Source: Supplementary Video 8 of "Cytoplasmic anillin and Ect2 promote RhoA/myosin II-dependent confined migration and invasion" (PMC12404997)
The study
The authors examine how cancer cells move through tight spaces, in microchannels, gels and living animals, and ask what anillin (a scaffolding protein known from cell division) and its partner Ect2 do there.

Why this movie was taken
It is part of the live-animal work. Human HT-1080 fibrosarcoma cells expressing GFP-anillin and NLS-mCherry were implanted in the deep dermis of nude mice and filmed by multiphoton microscopy through a dorsal skin-fold window. The cells followed are confined and near the tumour edge. Top: GFP-anillin (GFP-ANLN), purple heat map. Bottom: NLS-mCherry, a nuclear-targeted marker whose leakage into the cytoplasm reports nuclear envelope rupture, in rainbow colours. Both panels show the same field; colour bars give intensity. Purple arrowheads were added by the authors to mark GFP-anillin signal of interest. Methods give 20 min between time points; the clock runs 00:00 to 04:20, read as hours:minutes. Scale bar 20 µm.

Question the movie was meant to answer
Where is anillin in a confined cell in living tissue over time, and how does this relate to the state of the nuclear envelope?

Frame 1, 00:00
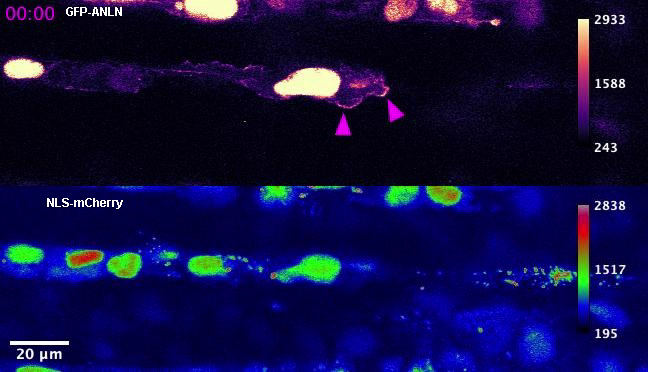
HT-1080 fibrosarcoma cells are lined up single file in a narrow track through the deep dermis, probably a cleft along collagen, muscle or another tissue interface. Anillin links RhoA, F-actin and myosin II, and Ect2 activates RhoA. In most interphase cells both are held largely in the nucleus, away from the cortex, until mitosis releases them (for Ect2, PMC3763371). The experiment asks whether anillin reaches the cortex in confined cells that are not dividing, and whether that requires a ruptured nuclear envelope, which would also spill NLS-mCherry into the cytoplasm.

The end cell of the file already has anillin outside its nucleus. Most fills the nucleus, where the signal saturates and would hide modest losses, while a thin rim lines the cortex of the cell body beyond it, at the arrowheads, and an elongated patch lies inside that cell body. The rim probably marks contractile actomyosin, though neither myosin nor RhoA is shown. The nucleus is drawn into a teardrop, tapering back toward its neighbours, which suggests squeezing; a single bright granule in the NLS-mCherry channel sits at the tip of the taper, and more lie along the cell's rear. NLS-mCherry remains concentrated in the nucleus. A faint haze beyond it, about a quarter of nuclear level at its brightest, overlaps the internal anillin patch instead of filling the cell, so a large ongoing leak is unlikely; an earlier, repaired rupture or a nuclear lobe out of focus remains possible. Several neighbouring nuclei carry NLS-mCherry but little GFP-anillin, probably reflecting uneven expression. Which way the end cell is moving cannot be told yet.

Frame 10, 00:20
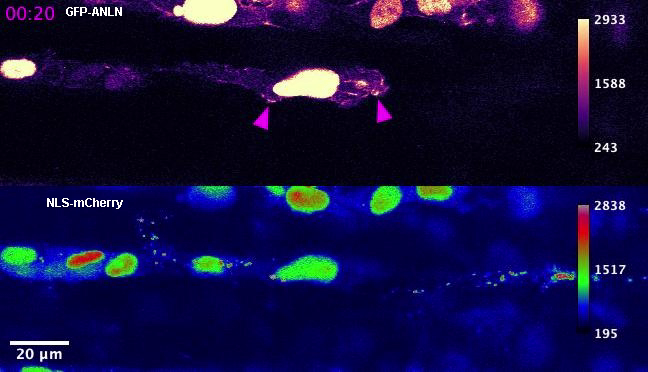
The end cell is remodelling its cortex while staying in place. The smooth anillin rim that bulged beside the front of the nucleus has faded, and anillin now gathers in short streaks and spots in the cell body beyond the nucleus, with another small patch at the opposite end, beside the nuclear taper (arrowheads). Extranuclear anillin is therefore not restricted to one end. Turnover within 20 minutes would suit a dynamic actomyosin cortex, perhaps one whose bulge has retracted, although neighbouring nuclei also change in appearance, so a shift in the optical plane could contribute.

The nucleus keeps its taper, but its narrow neck has filled out, suggesting that it deforms or that the squeeze has eased locally. NLS-mCherry stays inside, and the faint haze beyond it has weakened, so cortical anillin persists here without a detectable ongoing leak. Re-import after an earlier rupture could also explain that. Neither the nucleus nor the far tip has clearly advanced.

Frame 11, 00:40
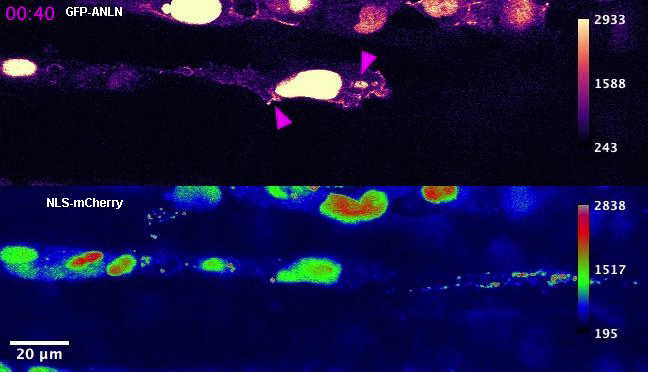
The end cell is concentrating its extranuclear anillin at both ends without clearly travelling. Beyond the nucleus, the streaks have given way to a jagged, folded rim around the tip, and the bright patch inside it has become a small oval with a dimmer centre (arrowhead). This could be cortex around a bleb or infolding seen in section, or an internal anillin assembly. At the opposite end, the patch beside the nuclear taper has drawn out into a short spike, probably where actomyosin puckers the cortex. Which pole leads is still unclear.

The nucleus keeps its taper and its NLS-mCherry, with no clear cytoplasmic rise, so this remodelling again proceeds without a detectable ongoing leak.

In the track above, an apparently notched NLS-mCherry nucleus carries GFP-anillin only in one lobe. It is probably two nuclei, differing in anillin expression, that have moved together or overlap, rather than one nucleus being squeezed.

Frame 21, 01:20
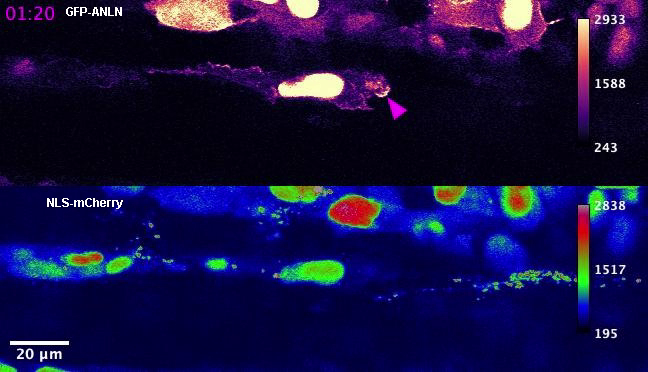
The end cell keeps redistributing its cortical anillin without advancing. By 01:00, anillin brightens a thin strand, faintly seen at 00:00, that runs back alongside the neighbours and is probably this cell's own long process, while spots persist beside the nuclear taper. By 01:20 those spots have faded, and anillin gathers in a bright crescent around a small rounded bud at the opposite tip (arrowhead), probably local contraction of a bleb-like bulge. Its NLS-mCherry stays nuclear, so again no leak is detected.

A cell in the track above behaves differently. Its nucleus, which carried a small bleb-like knob, no longer stands out: anillin now spreads across a broad cell body with a brighter edge, and NLS-mCherry is only diffuse. Envelope rupture, or breakdown on entering mitosis, would release both. But other nuclei are fading or brightening as the optical plane shifts, and this cell is cropped, so neither is established.

The notched nucleus now looks single and compact, as would happen if one of two overlapping nuclei had slid over the other or left the plane.

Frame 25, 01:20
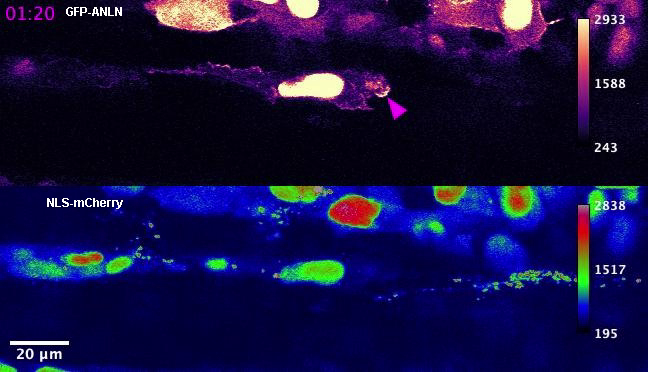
The cells cannot be said to have done anything new here, because the clock still reads 01:20 and this is the same time point held on screen. The anillin crescent on the end cell's terminal bud, the thin strand running back along the track and the NLS-mCherry confined to the tapered nucleus are therefore one observation, not evidence that any of them is stable. Whether the bud retracts, as a contracting bleb would, or persists, and whether the cell in the track above regains a distinct nucleus, as a repaired rupture might allow, must wait for the next 20-minute time point.

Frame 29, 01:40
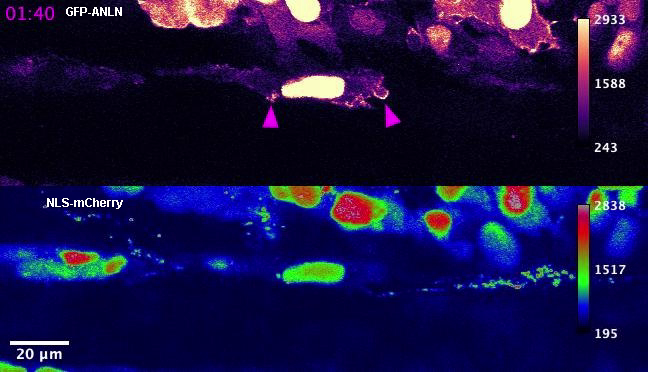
The end cell again has cortical anillin at both ends while staying in place. The terminal bud has persisted, its anillin sharpening from a clumped crescent into a thin cup, as expected for cortex lining a bleb-like bulge. A small patch has also returned beside the opposite end of the nucleus (arrowheads). The strand running back along the track has dimmed, through turnover or a plane shift. The nucleus is now blunter and more rod-like, perhaps because the squeeze on its narrow end has eased, and NLS-mCherry stays inside.

The cell in the track above now shows two rounded lobes meeting at a cleft, with diffuse anillin and no distinct NLS-mCherry nucleus. This favours mitosis and early cytokinesis over the rupture I considered, although the cell is cropped and no clear anillin ring is visible at the cleft.

Another cell in that track gathers anillin at a pointed cortical corner. NLS-mCherry haze has risen around its nucleus, but many nuclei brightened too, so focus may explain it.

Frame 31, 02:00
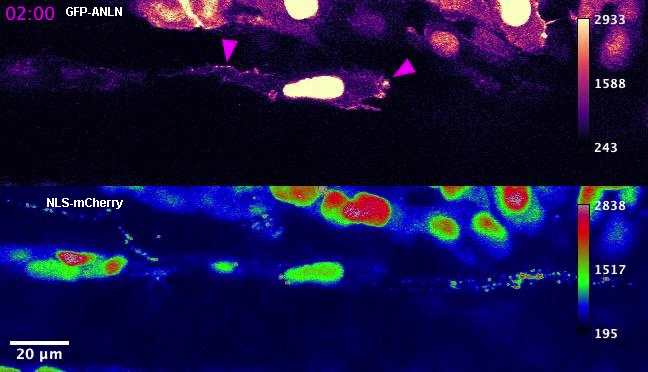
The end cell is breaking up its terminal anillin cup and loading more anillin along the strand behind it, still without advancing. At the tip, the cup has given way to two small clumps, and a pointed anillin-lined edge now juts out below them. This fits a bleb retracting as its cortex contracts, though persistence of small blebs is possible. The patch beside the nuclear taper remains but is weaker, while spots and a short line appear along the strand (arrowhead). The nucleus tapers backward again and retains NLS-mCherry, so no leak is detected. A small NLS-mCherry body beside the strand is what remains in view of a neighbour's nucleus, present since 00:00 and shrinking as it leaves the plane; the strand runs past it into the end cell's body, so it still reads as that cell's tail.

In the two-lobed cell above, anillin now forms a bright line at the cleft, the furrow evidence missing earlier, strongly favouring cytokinesis. Mitotic envelope breakdown would therefore explain its diffuse anillin and NLS-mCherry. The notched nucleus has two lobes again, making two overlapping nuclei more likely.

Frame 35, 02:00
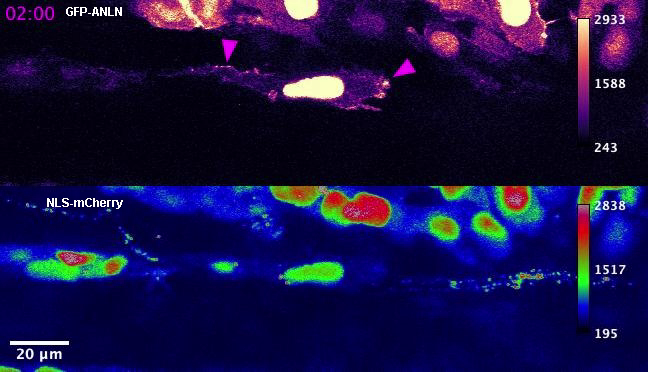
No new step in the cells can be read here: the clock still reads 02:00 and this is the same time point held on screen. The clumped anillin at the end cell's tip, the spots along the strand and the anillin line at the dividing cell's cleft therefore each remain a single observation, and none can yet be called stable.

The still does offer a useful comparison. In the probable dividing cell, NLS-mCherry is diffuse with no distinct nucleus, as expected once the envelope has broken down, whereas the end cell keeps a sharply bounded NLS-mCherry nucleus despite its cortical anillin. That argues against a large ongoing leak there, but a small or brief rupture, repaired between 20-minute samples, could still be missed. If the cytokinesis reading is right, two daughter nuclei should later re-form and reimport NLS-mCherry.

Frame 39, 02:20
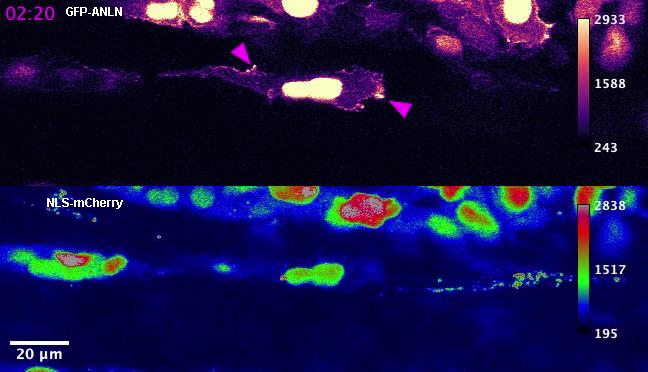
The dividing cell in the track above has finished mitosis: where anillin was diffuse with a bright line at the cleft, two compact, anillin-rich nuclei now sit side by side, each matched by a small NLS-mCherry nucleus. This is the outcome predicted at 02:00. Two envelopes have re-formed and import has resumed, pulling both proteins back from the cytoplasm within 20 minutes. It settles this cell's earlier diffuse signal as mitotic breakdown rather than rupture; abscission cannot be judged.

The end cell keeps anillin at its cortex without dividing. The pointed edge has shortened to a few spots, and anillin concentrates at the lower corner of a blunter tip, probably through local contraction. Behind the nucleus, anillin gathers in a small hook on a process that joins the cell body smoothly, as this cell's own tail should, and its thin end still reaches about 42 µm behind the nucleus. The nucleus has gained a shallow waist, suggesting squeezing or bending, yet NLS-mCherry stays inside, so no leak is detected.

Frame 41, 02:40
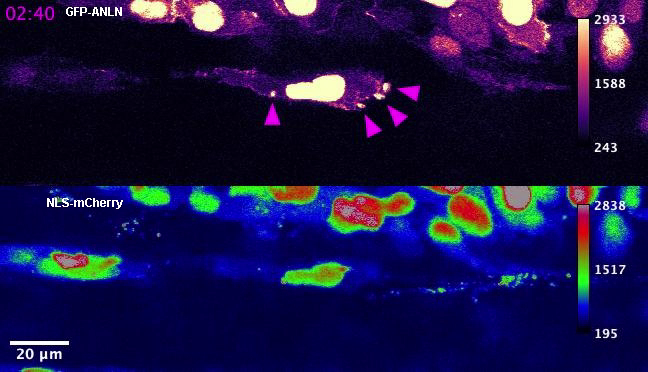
The end cell is condensing its cortical anillin into compact foci while its long tail begins to pull in. At the tip, the broken rim and corner patch have resolved into three bright clumps along the end and lower edge, while the upper rim has faded. Behind the nucleus, the faint spike has become a single bright spot, and the hook on the tail has dimmed (arrowheads). The thin outer tail has gone except for a dim, detached fragment, so the continuous tail is roughly 10 µm shorter; retraction fits, though its thin end could have left the plane. The foci fit actomyosin contracting at discrete points, though vesicles or shed membrane are possible. The tip has barely advanced. The nucleus is now stepped, with a narrow rear and broader front, probably still squeezed unevenly. NLS-mCherry stays inside, but its front corner carries a small pointed bright spot with no anillin counterpart: a granule against the nucleus, or possibly a tiny herniation.

In the track above, the daughter nuclei have moved farther apart, and one has rounded up with more anillin, consistent with post-mitotic nuclear expansion and continuing import. A nearby anillin-poor nucleus shows a rounded NLS-mCherry lobe on a narrow neck, a nuclear bleb or a second nucleus entering the plane.

Farther back in the file, a broad NLS-mCherry body has brightened around one intense nucleus since 02:00. Leakage could do this, but dim overlapping nuclei coming into focus fit as well.

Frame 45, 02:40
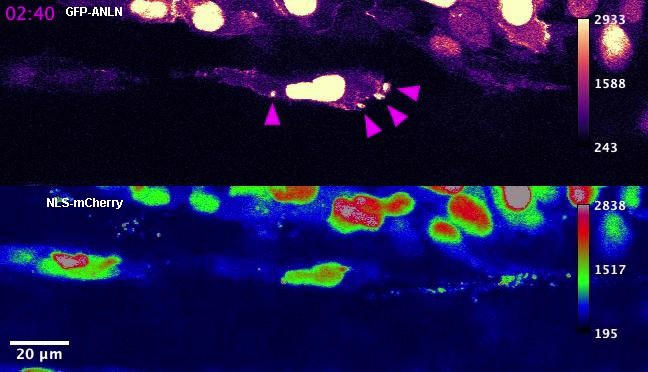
The cells have not moved on: the clock still reads 02:40 and this is the same time point held on screen. The end cell's three anillin clumps at the tip, the single spot behind its nucleus and the neighbour's necked NLS-mCherry lobe therefore each remain one observation, and none can be called stable.

The still does help separate leaked marker from other signal in that channel. The row of bright specks in the tissue beyond the end cell's tip has no matching anillin-lined cell body, and soluble NLS-mCherry escaping a ruptured nucleus should spread diffusely through the cytoplasm instead. The specks are probably autofluorescent granules or debris along a tissue interface, so they should not count as rupture. In the end cell itself, NLS-mCherry is still bounded by the stepped nucleus. Whether the anillin clumps disperse, or the neighbour's lobe rejoins its nucleus, needs the next 20-minute sample.

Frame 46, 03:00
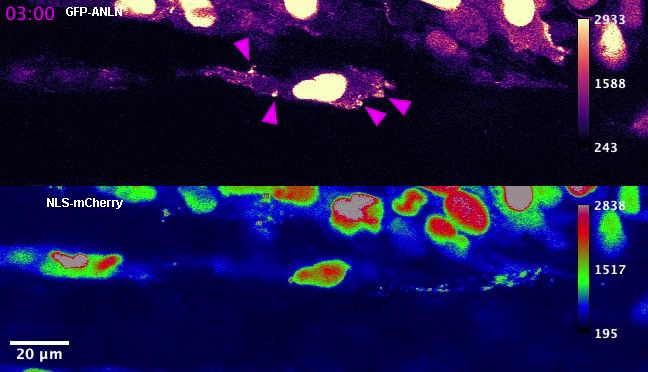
The end cell is drawing in its rear while some cortical anillin foci last. The tail now ends bluntly, with only a dim detached fragment where its thin outer part ran at 02:20, and anillin has brightened through what remains, which makes retraction likelier than a loss of focus. The spot behind the nucleus and the lower-edge clump survive the 20 minutes, but the terminal clumps have broken into a ragged cluster of granules. Anillin also returns to a small projection from the tail, at the site of the 02:20 hook (arrowheads). Foci that last or re-form in place fit local actomyosin anchoring or puckering, though retained membrane fragments could look similar.

The nuclear rear has drawn forward about 2–3 µm while its front barely moved, suggesting a push from the contracting rear or elastic recoil. NLS-mCherry remains inside, with only a small beak left at the front corner, so no leak is detected.

The neighbour's NLS-mCherry lobe is now separate, favouring a second nucleus over a bleb. In the track above, the cell with the anillin-lined corner has extended it by several micrometres, a clearer protrusion than the end cell makes.

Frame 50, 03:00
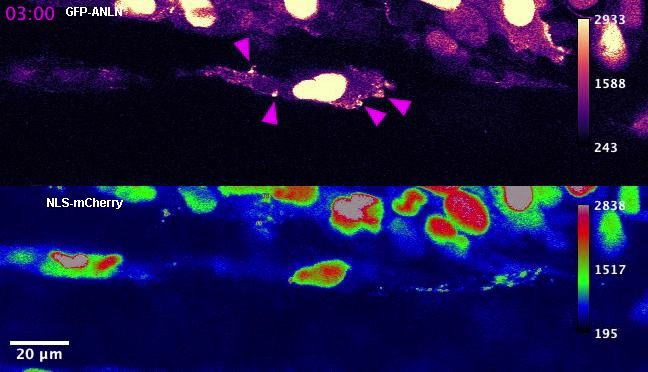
The cells show no new step: the clock still reads 03:00 and this is the same time point held on screen. The foci that the end cell shared between 02:40 and 03:00 therefore have no further evidence of persistence, and its shortened nucleus still bounds NLS-mCherry.

The still does allow a comparison with the protruding cell in the track above. That cell has anillin through its cytoplasm and along its leading corner, and NLS-mCherry haze around its bright nucleus, so it is a better candidate for envelope leakage than the end cell. The haze runs through much of the anillin-containing cell body with only a gentle decline, as soluble marker in cytoplasm should, and drops only in the outermost, probably thinner, part of the protrusion. It stands at no more than about 30% of nuclear level, since the nucleus is saturated, against roughly 10% in front of the end cell's nucleus. That share has changed little since 01:40, so it could be a lasting partial leak, incomplete import at high expression or out-of-focus nuclear signal, and rupture remains unproven. A haze that rises and then clears as the marker is reimported would support rupture and repair.

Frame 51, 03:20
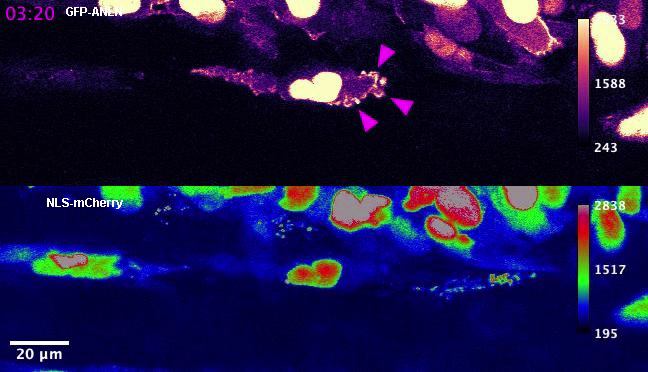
The end cell has loaded its tip cortex with anillin while both ends draw in and its nucleus folds. The granular cluster has spread into a bright, beaded rim with renewed upper-edge clumps (arrowheads), and mean anillin in the cell front outside the nucleus is about a quarter higher than at 03:00 and close to half above its level up to 02:20, probably a puckered, contracting cortex. The spot behind the nucleus and the tail's side focus no longer stand out, so my "long-lived" reading now holds only for the lower-edge anillin. The tail narrows to a brighter point about 11 µm nearer the nucleus than its end at 02:20, with the detached fragment gone, as retraction predicts. The tip has also withdrawn 2–3 µm, so the cell is shortening rather than advancing.

The nucleus now has a notch between two lobes in both channels, so the deformation is real rather than a patchy signal. Uneven squeezing or buckling could cause it. NLS-mCherry stays within both lobes at about ten times its level in the tip, so neither this deformation nor the anillin enrichment brings a detectable leak.

In the track above, the protruding cell has blunted its corner, and anillin lines its edge more continuously, consistent with cortical contraction. Its NLS-mCherry haze has not cleared, but brighter surrounding nuclei suggest a focal shift, leaving rupture unproven.

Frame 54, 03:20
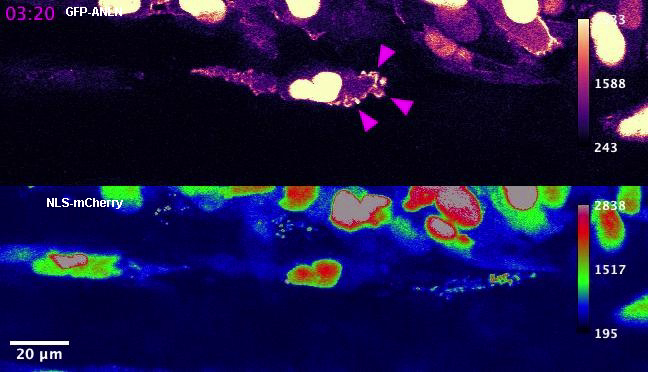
The cells show no new step: the clock still reads 03:20 and this is the same time point held on screen. The end cell's beaded anillin rim and notched nucleus therefore remain one observation, and neither can be called stable.

The still does show how the two proteins divide between compartments. Anillin is present through the end cell's cytoplasm, from the tip to the tail, as well as in beads at the cortex, whereas NLS-mCherry there is close to background. A cytoplasmic anillin pool without matching NLS-mCherry suggests incomplete import, export or new synthesis rather than a large ongoing leak, although anillin released by an earlier rupture could stay bound at the cortex after NLS-mCherry was reimported. This nucleus is not saturated for NLS-mCherry, so a large loss should be visible, but a small leak diluted into the cytoplasm could be missed. Whether the notch relaxes or deepens needs the next 20-minute sample.

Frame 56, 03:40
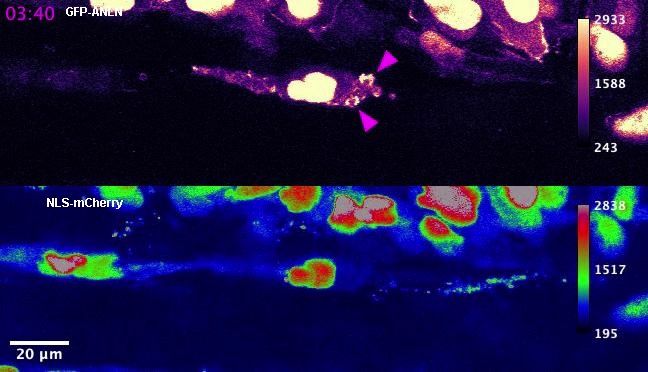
The end cell is drawing its tip inward and splitting its anillin into two masses. The beaded rim has broken into clumps with small loops at the upper and lower corners (arrowheads), while the tip has pulled back about 2 µm. This fits cortex folding or small blebs collapsing under contraction. A dim anillin spot now lies just beyond the tip, perhaps a shed membrane fragment or the end of a thin retraction fibre.

The nuclear front has withdrawn by a similar distance while its rear held, so the nucleus shortens as a retracting cortex would predict, although rotation could look alike. The notch persists, making the deformation sustained, yet NLS-mCherry stays in both lobes. The faint NLS-mCherry strip behind joins a neighbour's nucleus and is not matched in the tip, so it is weak evidence for a leak.

In the track above, the protruding cell has re-formed a pointed corner in a new direction, suggesting cycles of extension and contraction.

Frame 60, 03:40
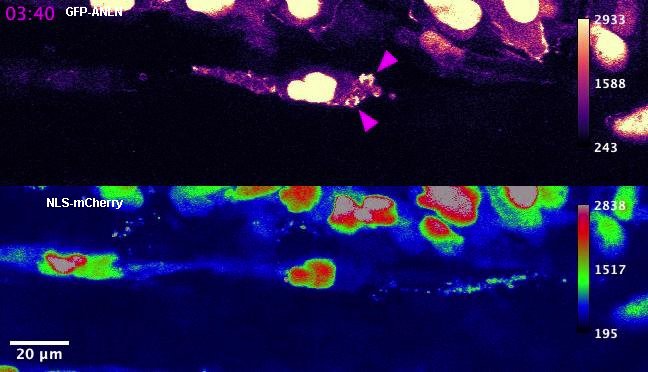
The cells show no new step: the clock still reads 03:40 and this is the same time point held on screen. The end cell's two anillin masses, its withdrawn tip and the spot beyond it therefore remain one observation, and whether the retraction continues is still open.

The still does bear on how the nucleus is being deformed. The notch cuts in mainly from one side, while the opposite contour runs almost smoothly from lobe to lobe. That fits a local fold or indentation, perhaps against a tissue fibre or through buckling as the nucleus shortens, better than a ring-like constriction, although a single optical plane cannot exclude a ring. NLS-mCherry is similar in both lobes and continuous between them. A binucleate cell could look like this, but the nucleus appeared undivided earlier and this cell has shown no division here, so one folded nucleus with its marker retained is likelier.

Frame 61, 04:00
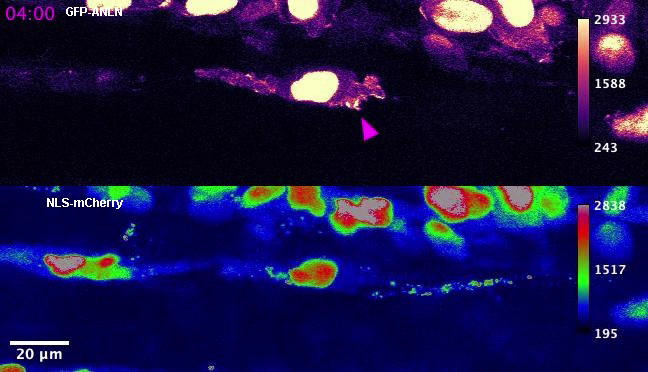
The end cell is rounding its nucleus back out while pushing a bulge from its tip. The upper anillin clump has opened into a rounded lobe, set off by a notch in the cell outline, with anillin spread through it and a bright line along its lower edge. This fits cytoplasm filling a bleb-like bulge whose cortex is reassembling on one side. The lower-edge mass stays bright (arrowhead), so the two masses have diverged. The tip has regained only about 1–2 µm, so the earlier retraction was not sustained. The spot beyond it has nearly vanished.

The nuclear notch has largely filled in, suggesting elastic recovery from a reversible fold, though rotation could contribute. NLS-mCherry stays nuclear. A speckled patch has joined the single bright granule that has marked the nuclear rear since 00:00. It is granular rather than diffuse and resembles the tissue specks, some of which lay along this cell's rear at the start, so it is weak evidence for rupture; a nuclear fragment is possible.

The protruding cell's anillin edge has faded, but neighbours also changed brightness, so this may be focus.

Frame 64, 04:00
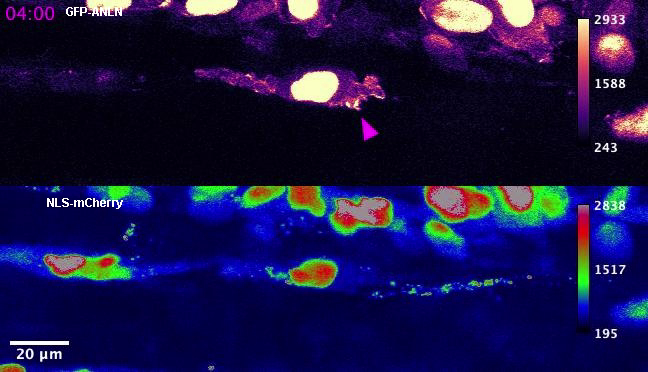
The cells show no new step: the clock still reads 04:00 and this is the same time point held on screen. The end cell's bulge and the recovery of its nucleus therefore remain one observation.

The still does help place the speckled NLS-mCherry-channel patch behind the nucleus. It overlaps the anillin-containing tail, so it may lie inside this cell rather than in the tissue. Simple bleed-through from GFP-anillin is unlikely, because the brighter anillin at the tip has no matching specks. Autofluorescent granules, perhaps lysosomes, or a nuclear fragment remain possible. The faint haze farther along the tail could be a small leak, but it also runs toward the neighbour's process, and the tip shows little comparable signal. Leaked soluble marker should reach both ends, so a large ongoing rupture remains unlikely. Only the 04:20 sample can show whether the patch persists.

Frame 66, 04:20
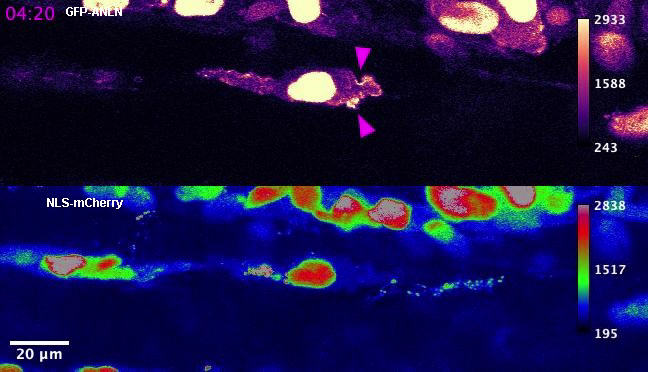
The end cell is rebuilding cortex around its terminal bulge while its nucleus finishes rounding up. Anillin now traces the notch at the bulge's base as a sharp curved line and rims more of the lobe, while the lower-edge mass persists (arrowheads). This fits actomyosin reassembling under a bleb-like bulge and contracting at its neck. The tip has not advanced, and the tail has not re-extended.

The nuclear notch is gone, supporting a reversible fold, and NLS-mCherry remains nuclear. The speckled patch behind the nucleus has persisted, brightened and extended about 7 µm farther back in the tail. It is still granular, and no matching bright anillin mass appears there, favouring autofluorescent granules over leakage or a nuclear fragment.

In the track above, the notched NLS-mCherry nucleus has parted into two bright bodies, supporting two nuclei, and the protruding cell has withdrawn its corner.

Across 4 h 20 min, the end cell kept remodelling cortical anillin and retracted its tail without dividing or a detected rupture, although brief or earlier ruptures remain possible.

